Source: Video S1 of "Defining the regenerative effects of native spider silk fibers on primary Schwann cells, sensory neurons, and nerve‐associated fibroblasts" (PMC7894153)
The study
The authors culture primary rat Schwann cells, nerve-associated fibroblasts and dorsal root ganglion neurons on untreated dragline silk of the spider Nephila edulis, or on laminin-coated dishes, and compare their shape, proliferation and migration. The aim is to set reference values for silk fibers used as guides inside nerve conduits.

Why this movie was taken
It is part of the migration measurements. By its label it shows Schwann cells on silk; the companion Video S2 shows fibroblasts on silk, and the frames carry no cell-type label, so the match relies on the numbering. Schwann cells from adult rat sciatic nerve were seeded on a crisscross mesh of silk fibers in an uncoated chamber, and filming began about 1 h later. Single phase contrast panel, no fluorescent marker. The coloured dots and lines are manual tracks added afterwards, one per tracked cell; colours do not mark cell types. One picture every 10 min for about 22 h; clock at lower left. Scale bar 100 µm.

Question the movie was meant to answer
Do freshly seeded Schwann cells move on the silk fibers and, if so, how far, how fast and in what directions?

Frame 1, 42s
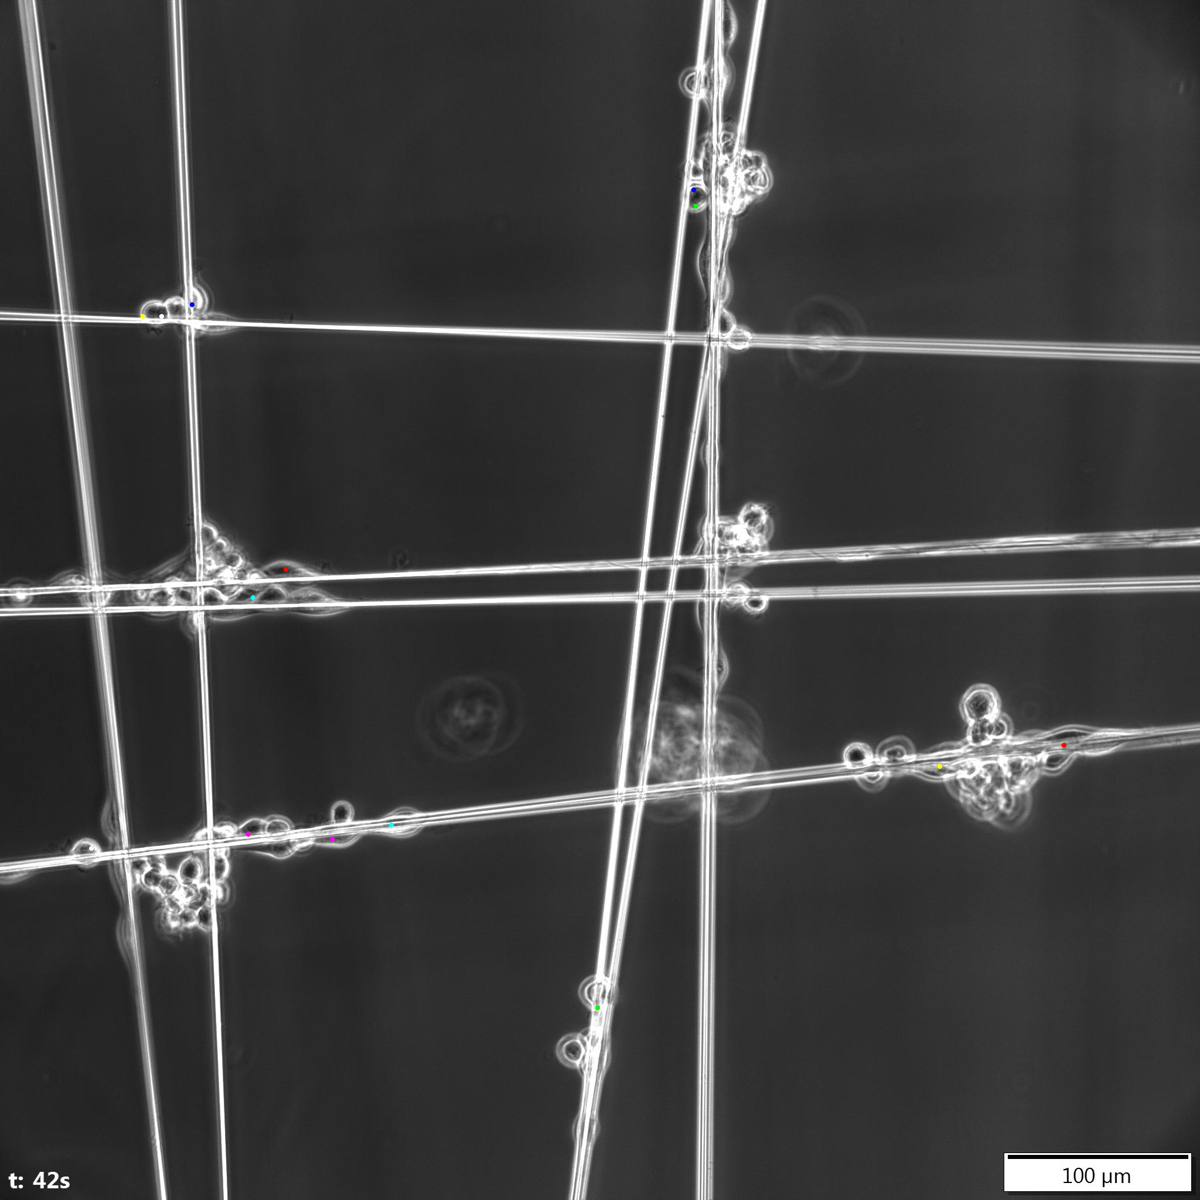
Schwann cells, the glia of peripheral nerve, are settling here on bare dragline silk. After nerve injury, Schwann cells are known to become repair cells that elongate, line up along basal lamina tubes and guide regrowing axons. A silk fiber in a conduit is meant to replace that linear track, and the experiment asks whether freshly seeded cells can grip it and crawl, how fast and in which directions. Gripping requires adhesions, probably integrins binding proteins adsorbed from the medium or secreted by the cells, while actin and myosin supply the pull. Phase contrast cannot identify cell type, so some fibroblasts may be present.

About an hour after seeding, the population is partway through attachment. Many cells are still round and bright-edged, with little spreading, and they sit in clumps mostly at fiber crossings, where several strands probably trapped aggregates. Others have already adhered: at the margins of the left-hand clumps, tracked cells are flattened and taper along the silk, and thin spindle-shaped cells hug some vertical strands. Cells in the clumps still hold to one another, so neighbours may compete with silk for adhesion. Long stretches of fiber remain empty, leaving room to migrate. A single frame cannot show movement yet.

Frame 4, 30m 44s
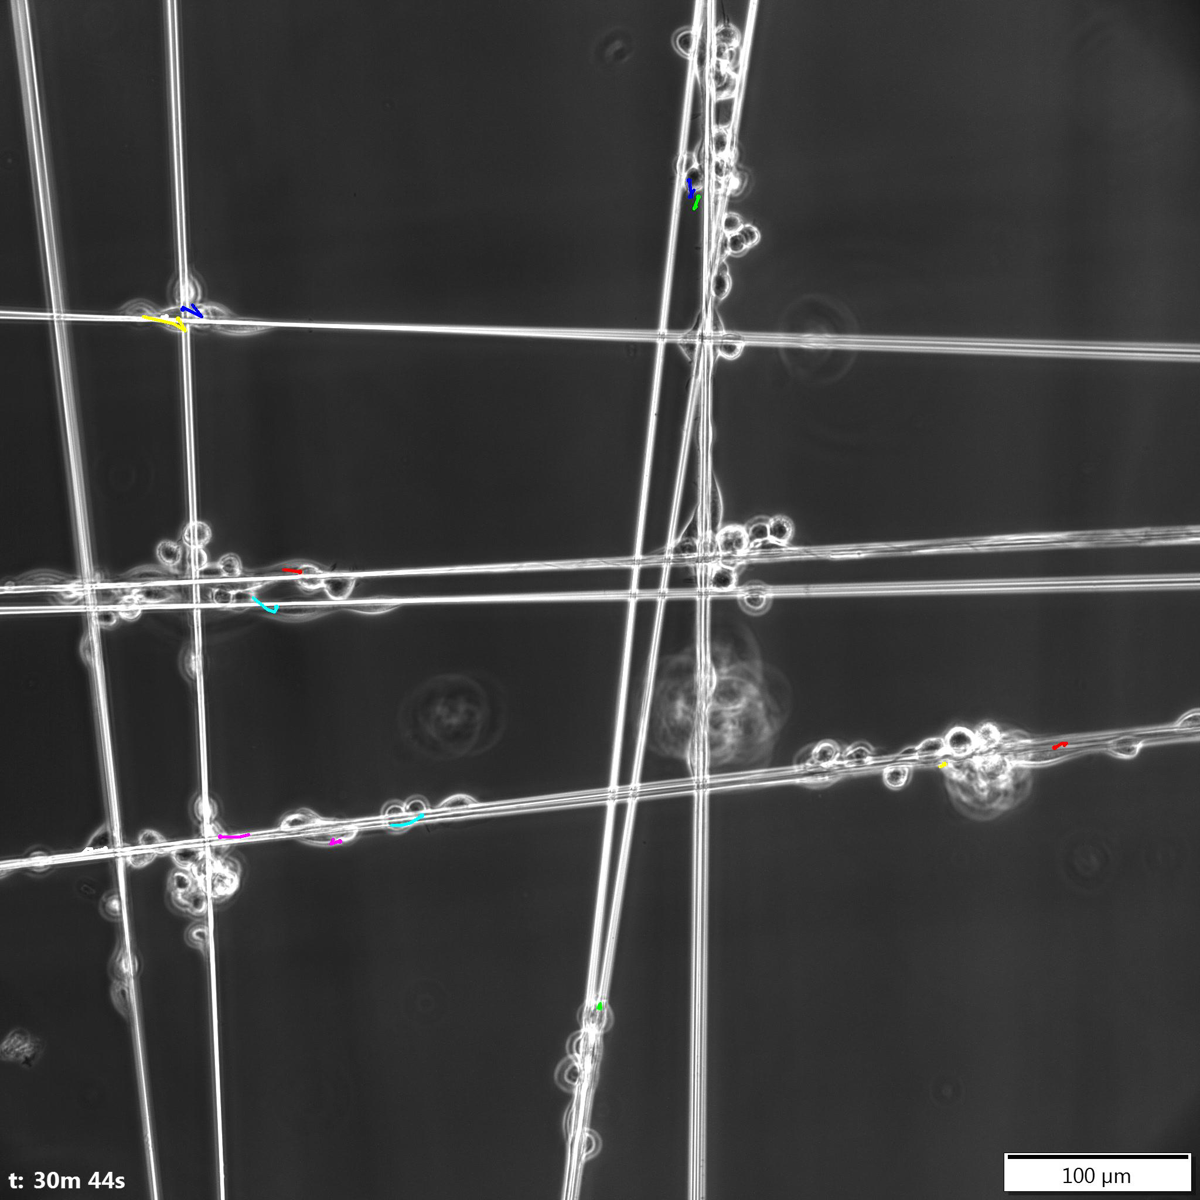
Schwann cells are now moving on bare silk, and the clumps are reorganizing. At the upper right crossing, the clump has loosened into a beaded row along the vertical strands; at the two left crossings, single cells now sit on strands that were empty nearby. The most mobile tracked cells cover roughly 15 to 25 µm in half an hour, mostly along a fiber, while others barely move. The mesh itself shifted by about 5 µm, so the shortest tracks may not be true crawling.

Not every cluster disperses. The lower left clump shrinks into a tighter ball even as cells appear on the strands beside it, and the right-hand clump draws in an outlying round cell. Probably cell-cell adhesion and actomyosin tension compete with grip on the silk. Many cells on fibers are still round, and the spindle on the leftmost strand has given way to rounded bodies, suggesting that early spreading is reversible and adhesions are still immature.

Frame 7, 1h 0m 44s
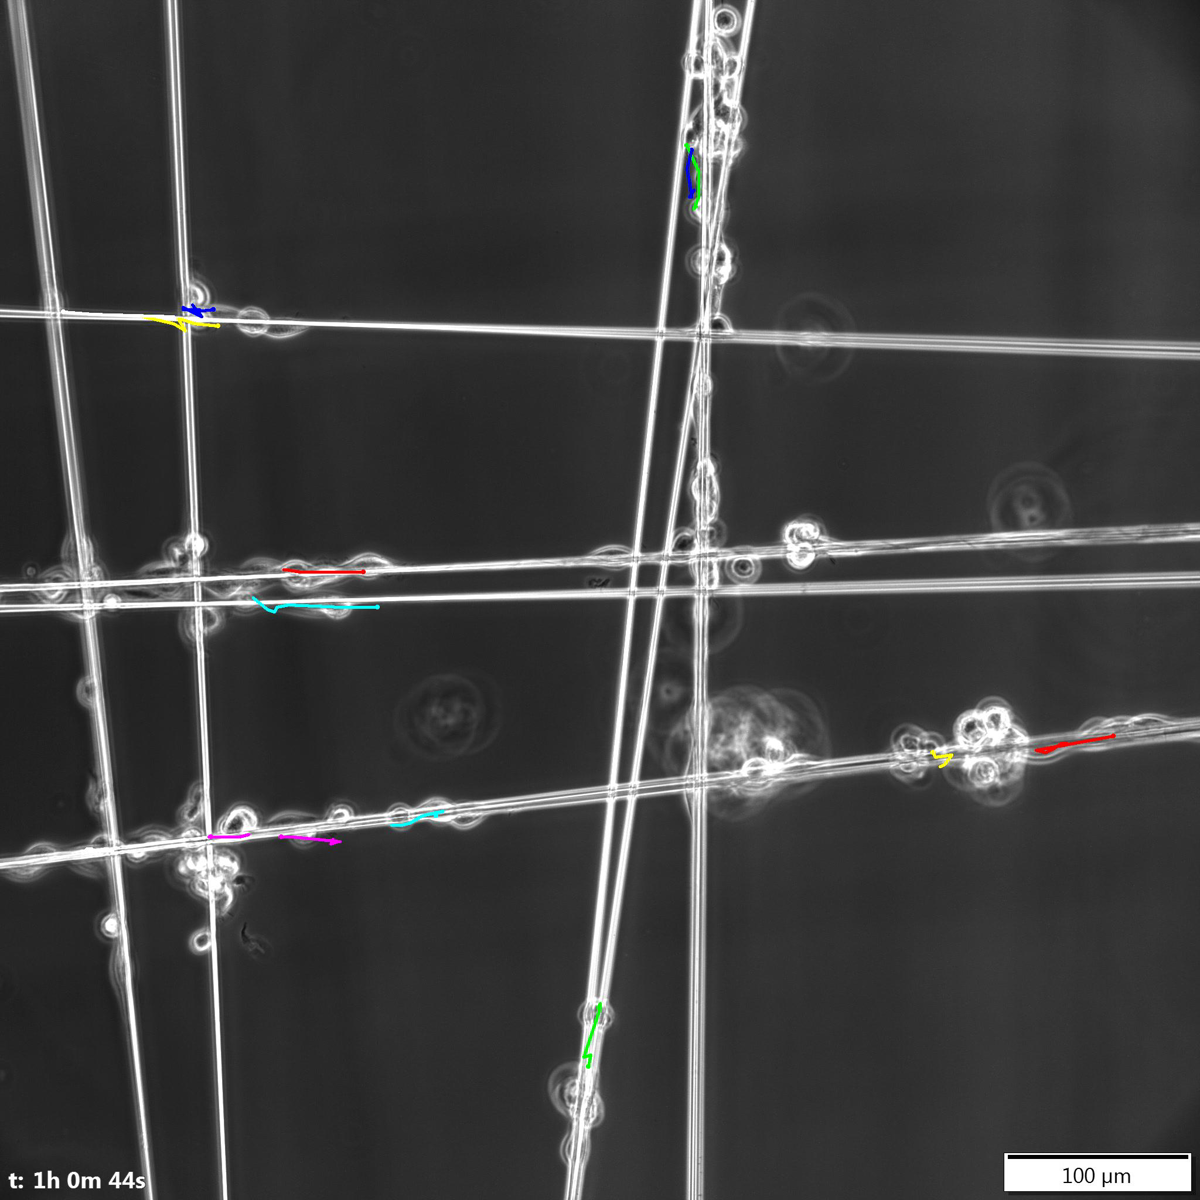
Schwann cells now travel faster and in bursts, along the silk in both directions. Several tracked cells gain 30 to 50 µm in half an hour, well beyond the mesh drift. The cell on the lower strand of the middle left pair waits about 10 min, then covers some 50 µm; the tracked cell on the lowest part of the slanted strands makes nearly all its ~30 µm in the first 10 min, then stalls. Such stop-and-go movement would fit a cell extending, gripping and then releasing its rear, though peaks of 3 to 4.5 µm/min, the fastest just beyond the right-hand clump, probably include shape change, sliding on weak adhesions or a tracking error.

Direction is not simply outward from the clumps: one tracked cell on the lower strand heads toward the lower left clump, and a small row of cells slides about 30 µm into the large hanging aggregate. Meanwhile cells beyond the right-hand clump flatten into low, elongated profiles, suggesting firmer grip on the silk. Cell-cell cohesion and fiber adhesion still appear to compete.

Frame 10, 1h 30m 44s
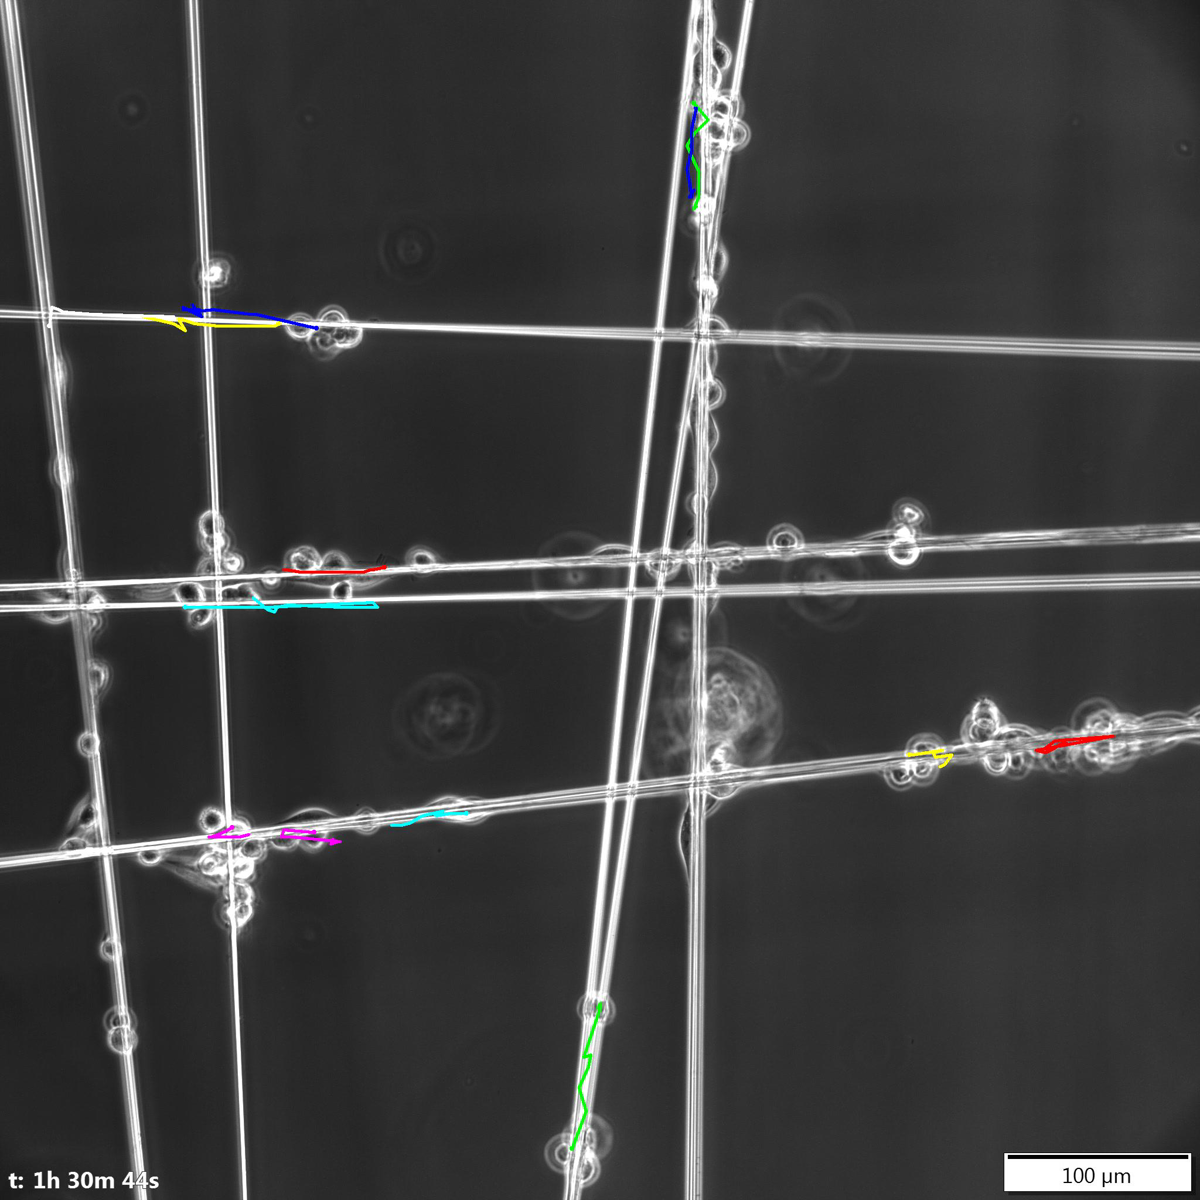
Schwann cells now travel together as well as singly, and their direction along the silk is reversible. At the upper left crossing, two tracked cells advance roughly 35 and 55 µm and gather with a neighbour into a small cluster. A round pair on the upper right strand covers about 55 µm fairly steadily, and the group low on the slanted strands also slides outward, so movement does not require a spread, spindle shape.

The tracked cell on the lower strand of the middle left pair doubles back about 100 µm, ending at the crossing beyond its starting point. That is too fast for ordinary crawling; recoil of a stretched cell after losing its front adhesion, or a tracking swap, could contribute. Nearby spindles round up, so spreading remains reversible. The right-hand clump shifts outward and splits, while a broad cell stretches from the lower left clump toward the leftmost strand, consistent with cohesion and silk adhesion competing. One left strand shifts about 12 µm near the end, so short displacements there may be passive.

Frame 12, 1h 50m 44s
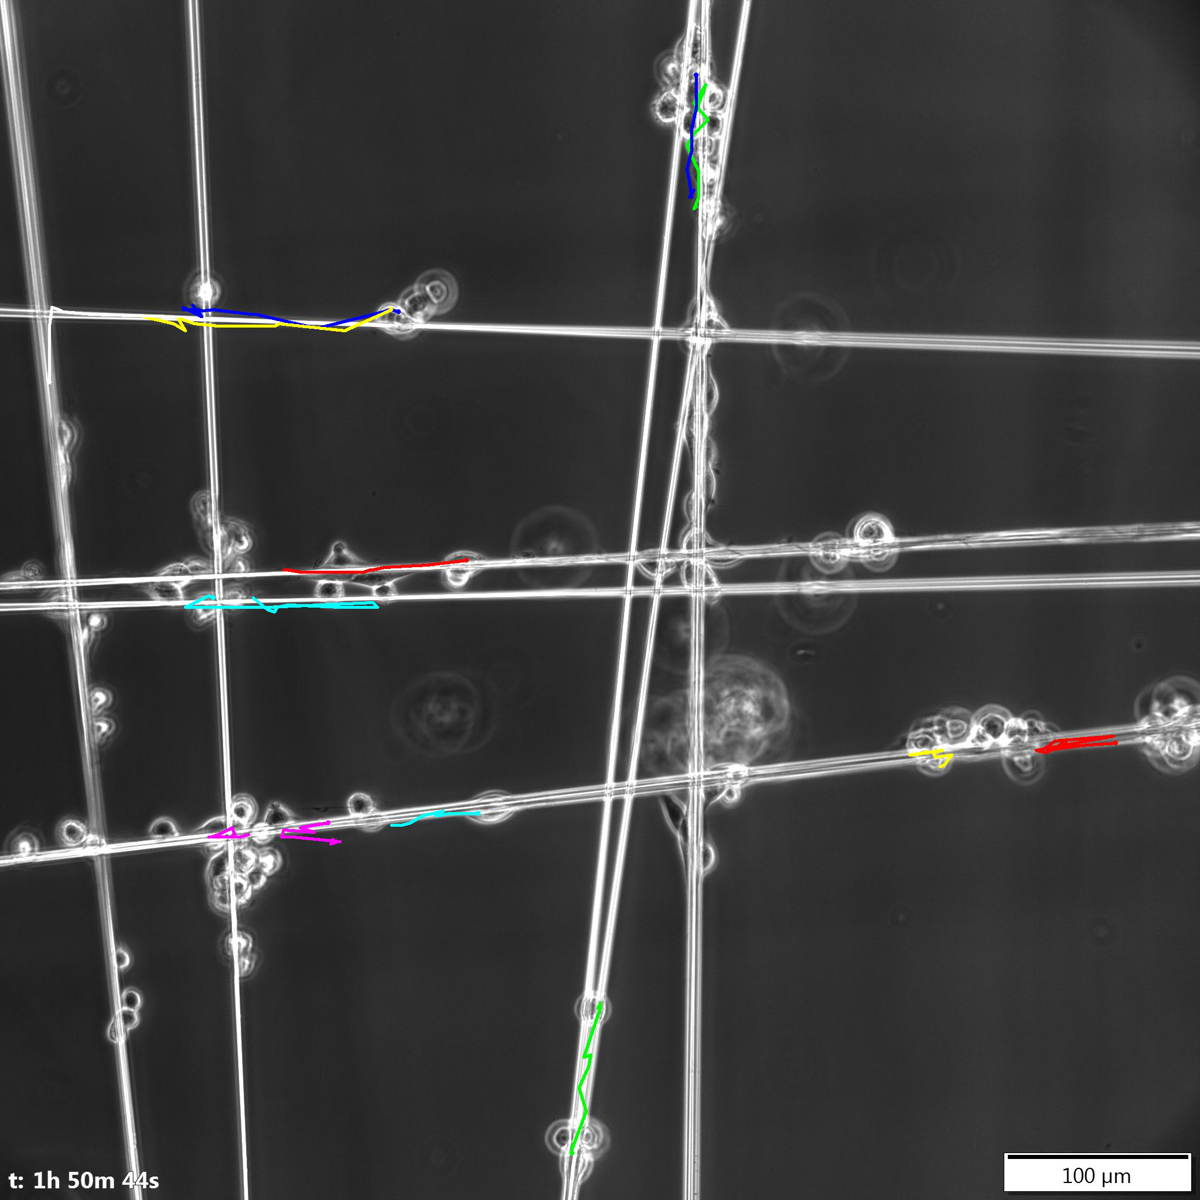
Schwann cells are still moving mainly as attached groups, and cohesion now often outweighs spreading. On the upper left strand, one tracked cell rides about 40 µm in 10 min with the small cluster ahead and then stops; the second arrives 10 min later. The cluster now leans off the silk, held at its base, so probably only a few cells have traction and carry the rest. At the upper right, cells rise along the strands into a larger cluster, while part of the right-hand clump pulls about 35 µm outward, leaving a tracked cell almost still.

Crawling alone also occurs: the leading tracked cell on the middle strand covers about 45 µm steadily. The cell that doubled back only jitters near its crossing.

Spreading is still reversible. The broad cell stretched from the lower left clump has let go, leaving rounded cells nearby, whereas new tapered cells bridge the middle strand pair. Adhesions are probably still too weak to hold against contraction.

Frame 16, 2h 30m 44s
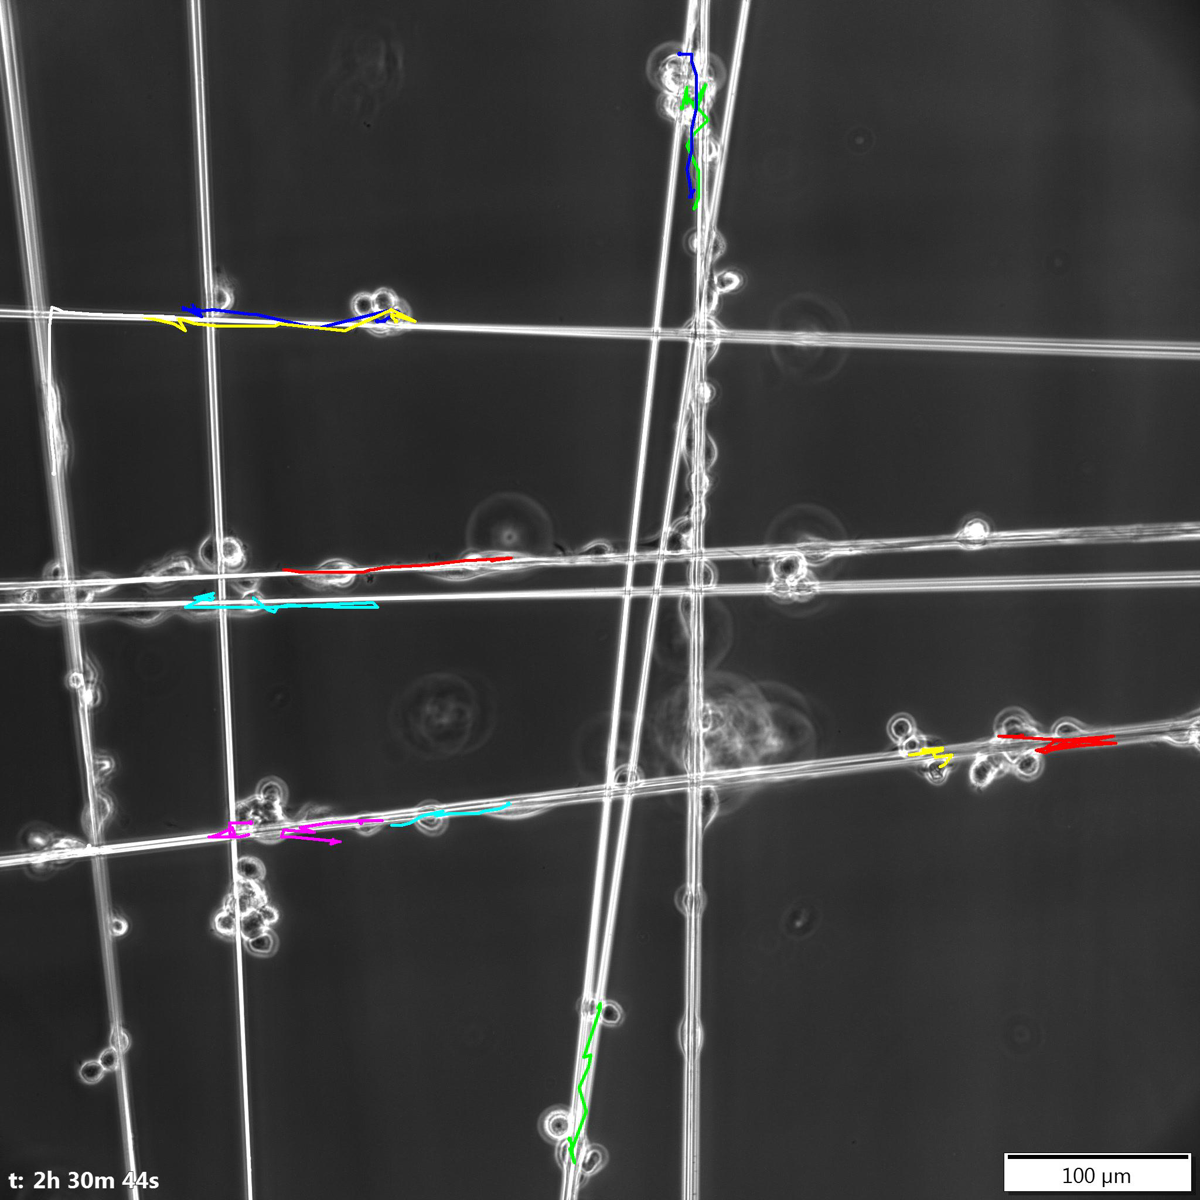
Schwann cells now divide more clearly into those gaining grip on silk and those rounding into clumps. Along the middle strand pair, the bridging cells of the last frame first round up. Low, tapered cells then hug the silk there, and others stretch between the left-hand strands. This weakens my earlier suggestion that adhesions are generally too weak to hold, and more integrin-silk contacts are probably maturing.

Movement remains bursty and reversible. The leading tracked cell on the middle strand makes nearly all of its ~20 µm in one 10 min step, then stops as a flat spindle. A tracked cell beside the lower left crossing gains about 28 µm, then stalls. An untracked cell probably covers some 95 µm down the lower vertical strand, slowing as it goes. The round pair that had travelled outward on the upper right strand has turned back, ending about 40 µm farther in.

Clumps tear as well as tighten. The lower left one lengthens and splits, leaving cells at the crossing and a ball below, while the upper right cluster compacts. The leaning cluster settles back against its strand, as contraction around a held base would produce.

